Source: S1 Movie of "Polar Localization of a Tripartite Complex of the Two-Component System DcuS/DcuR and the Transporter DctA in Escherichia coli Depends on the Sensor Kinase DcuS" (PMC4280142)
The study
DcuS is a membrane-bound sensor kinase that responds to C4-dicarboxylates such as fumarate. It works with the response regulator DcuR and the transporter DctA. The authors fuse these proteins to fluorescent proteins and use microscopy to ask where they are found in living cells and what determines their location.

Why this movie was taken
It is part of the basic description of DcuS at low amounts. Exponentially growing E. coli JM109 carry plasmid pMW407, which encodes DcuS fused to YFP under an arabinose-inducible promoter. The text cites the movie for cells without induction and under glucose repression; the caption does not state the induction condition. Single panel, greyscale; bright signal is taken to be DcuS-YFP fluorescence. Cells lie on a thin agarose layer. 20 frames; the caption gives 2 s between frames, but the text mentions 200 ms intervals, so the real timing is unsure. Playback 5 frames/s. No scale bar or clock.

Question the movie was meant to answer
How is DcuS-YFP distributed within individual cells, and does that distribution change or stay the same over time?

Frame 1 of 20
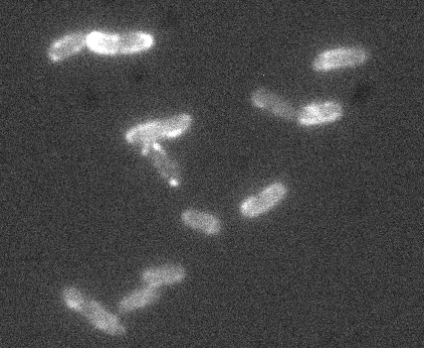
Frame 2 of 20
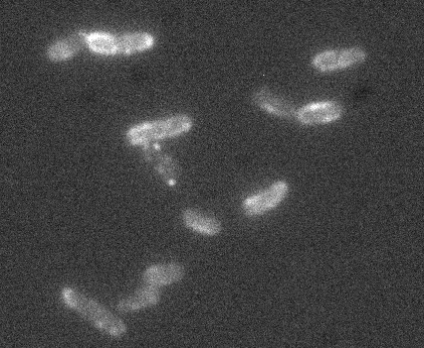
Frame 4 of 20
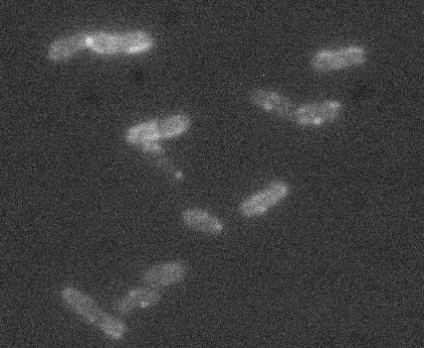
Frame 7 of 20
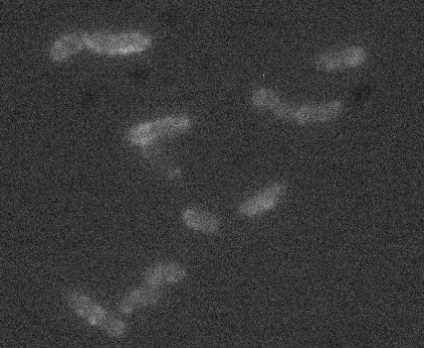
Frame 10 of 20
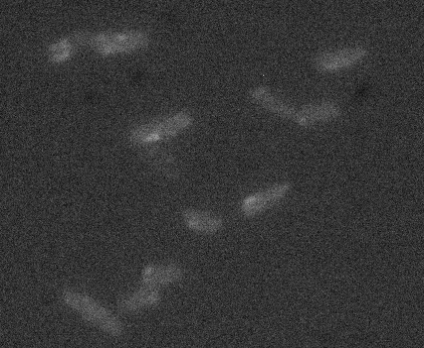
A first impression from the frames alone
DcuS-YFP pattern changes are large before bleaching leaves few emitters. Seen: the brightest cell has nearly continuous labelled margins in frame 1, a dimmer-centred loop at one end in frame 2, a nearly even fill in frame 3, signal at the inner pole and far lower flank in frame 4, and an even fill again in frame 5. Other cells keep their margins in frame 3, so a field-wide focus shift does not explain it. Inference: many independent molecules should average to a steady pattern, so big early fluctuations point to DcuS moving in groups, to collective membrane redistribution, or to single cells rocking. The notes use small emitter number to explain late patchiness, but that does not cover these bright frames. The companion CitA movie looks similar, so any cause may be general to membrane proteins or to the imaging.

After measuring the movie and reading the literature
Early sensor flicker does not require moving groups
The glowing pattern of a bacterial sensor protein really does change between frames while the cells are still bright, but simulations show that a few hundred independently moving molecules would flicker as much, so the change alone does not show that the protein moves in large groups.

The first reader saw DcuS-YFP patterns change strongly while cells were still bright, and argued that many independent molecules should give a steady picture, so the protein moves in groups, the membrane redistributes, or cells rock.

What cannot be tested comes first. There are no fixed cells, membrane dye, unrelated YFP protein or unlabelled cells, and a test for YFP blinking was inconclusive. The cause stays inferred.

The change itself is real. It exceeds four times camera-noise variance in all 10 DcuS segments and 50 of 50 early pairs; in CitA, 40 of 45 pairs and 7 of 9 segments throughout. Its size is 14-18% per frame against 2-3% noise, without strong field-wide synchrony. Frame 1 of the brightest cell is partly clipped.

The averaging argument fails. Simulated cells with 250 independent monomers flicker by 19-21% in the early frames, at least as much as observed. Hundreds of emitters per cell leave only tens in each resolvable patch (inference).

The reader's own test, flicker against remaining signal, is ambiguous. Late/early flicker rises in 8 of 10 DcuS segments, median 1.20. Dimers with an assumed 5-count non-bleaching background give 1.24 and also match slope and late dark floor; tetramers with 2 counts match too. But 8-mers with zero background come close, and CitA (median 0.92, rising in 3 of 9) fits groups of 8-16 better. Other mismatches: the steady pattern share is below the simulations, and transverse change is above them. I therefore give small mobile units about 55% for DcuS, larger groups 25%.

Rocking contributes but is not sufficient. Outline jitter is 0.6-0.8 px; jitter alone gives 7-8% flicker, and rigid-motion and focus terms explain 17% of DcuS deviations.

The paper cites this movie for DcuS changing positions between frames and calls DcuS a dimer and higher oligomer. FRAP shows polar exchange over about a minute, slower than the frame-to-frame change suggests, hinting at a retained fraction (inference). Mobile foci and patches of other E. coli membrane proteins are published; native DcuS is scarce.

Fig. 1B looks like movie frame 1, yet its legend names chromosomal expression and the movie caption a plasmid; with 200 ms versus 2 s also in conflict, copy number and diffusion rate cannot be fixed.

Verdict: observation confirmed; the step from large early flicker to collective motion is not supported, and group size is undetermined.

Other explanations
1. Larger groups (about 8 or more) moving together: about 25% for DcuS, higher for CitA. For: nearly flat relative SD; points (a) and (b). Against: 8 of 10 DcuS segments rise; with 5 counts, 8- and 16-mers give late/early 0.92-0.94 and slope 2.14-2.32, above the pooled CI. Decisive test missing: autofluorescence of unlabelled cells.
2. Cell rocking or shift as sole cause: about 5%; as contributor about 70%. For: cell-specific outline jitter 0.6-0.8 px rms (may include some pattern change); transverse share 0.23 resembles pure jitter, 0.27. Against: 0.8 px jitter alone gives relative SD of only 0.07-0.08; shift, rotation and focus terms explain 17% of deviations in DcuS, 24% in CitA; simulated roll lowers axial share to 0.14-0.19, observed 0.41 (narrower simulated spot).
3. YFP blinking instead of movement: about 15%, not separable. Cell totals step by 0.04-0.17 across both movies, so neither conserved redistribution nor blinking is excluded.
4. Camera noise, field-wide focus or drift as main cause: rejected (common outline shift 0.2-0.4 px).

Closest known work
Nearest: PMC4280142 (source, opened) already reports DcuS-YFP changing position between frames in this movie. Left as new: only the measurement against bleaching, which does not settle group size.
PMC4276291 (opened, passages): weakly expressed model membrane protein in E. coli forms mobile foci of 30-70 GFP by TIRF; TatA-GFP D 0.13 +/- 0.03 um2/s. Same: mobile membrane signal; differs: other proteins, calibrated stoichiometry.
PMC4082705 (opened, passages): E. coli respiratory complexes in 300-500 nm mobile patches; other proteins, TIRF/FRAP.
PMC6120080 (opened, passages): most B. subtilis membrane proteins patchy or punctate, about 20% polar; other organism.
PMC6811640 (opened, passages): molecule number from bleaching fluctuations; same variance logic, yeast.
PMC9429925 (opened, passages): native DcuS 0.29-0.38 uM, roughly 200 per cell if 1 fL (my conversion); tracks DcuR instead.

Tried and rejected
Blinking versus movement from cell totals: inconclusive. Exponential-plus-constant background fits: unstable, offsets -18.7 to +19.7; fixed backgrounds and the late dark floor were used instead, and the floor does not fix group size. First simulations (spot 1.9-2.2 px) gave spatial correlation too narrow, 0.38 against 0.61 at 4 px; replaced by 3.3-4 px. Checks used 0.0645 um/px; the Fig. 1B scale bar implies about 0.045, used in checks. An earlier D estimate of 0.05 um2/s was revised to roughly 0.1 after a check (0.05 gives lag-1 0.32, 0.1 gives 0.15, 0.2 gives 0.07). Roll was not resimulated with the wider spot. Figure file was not in the sandbox, so the Fig. 1B match is by eye.

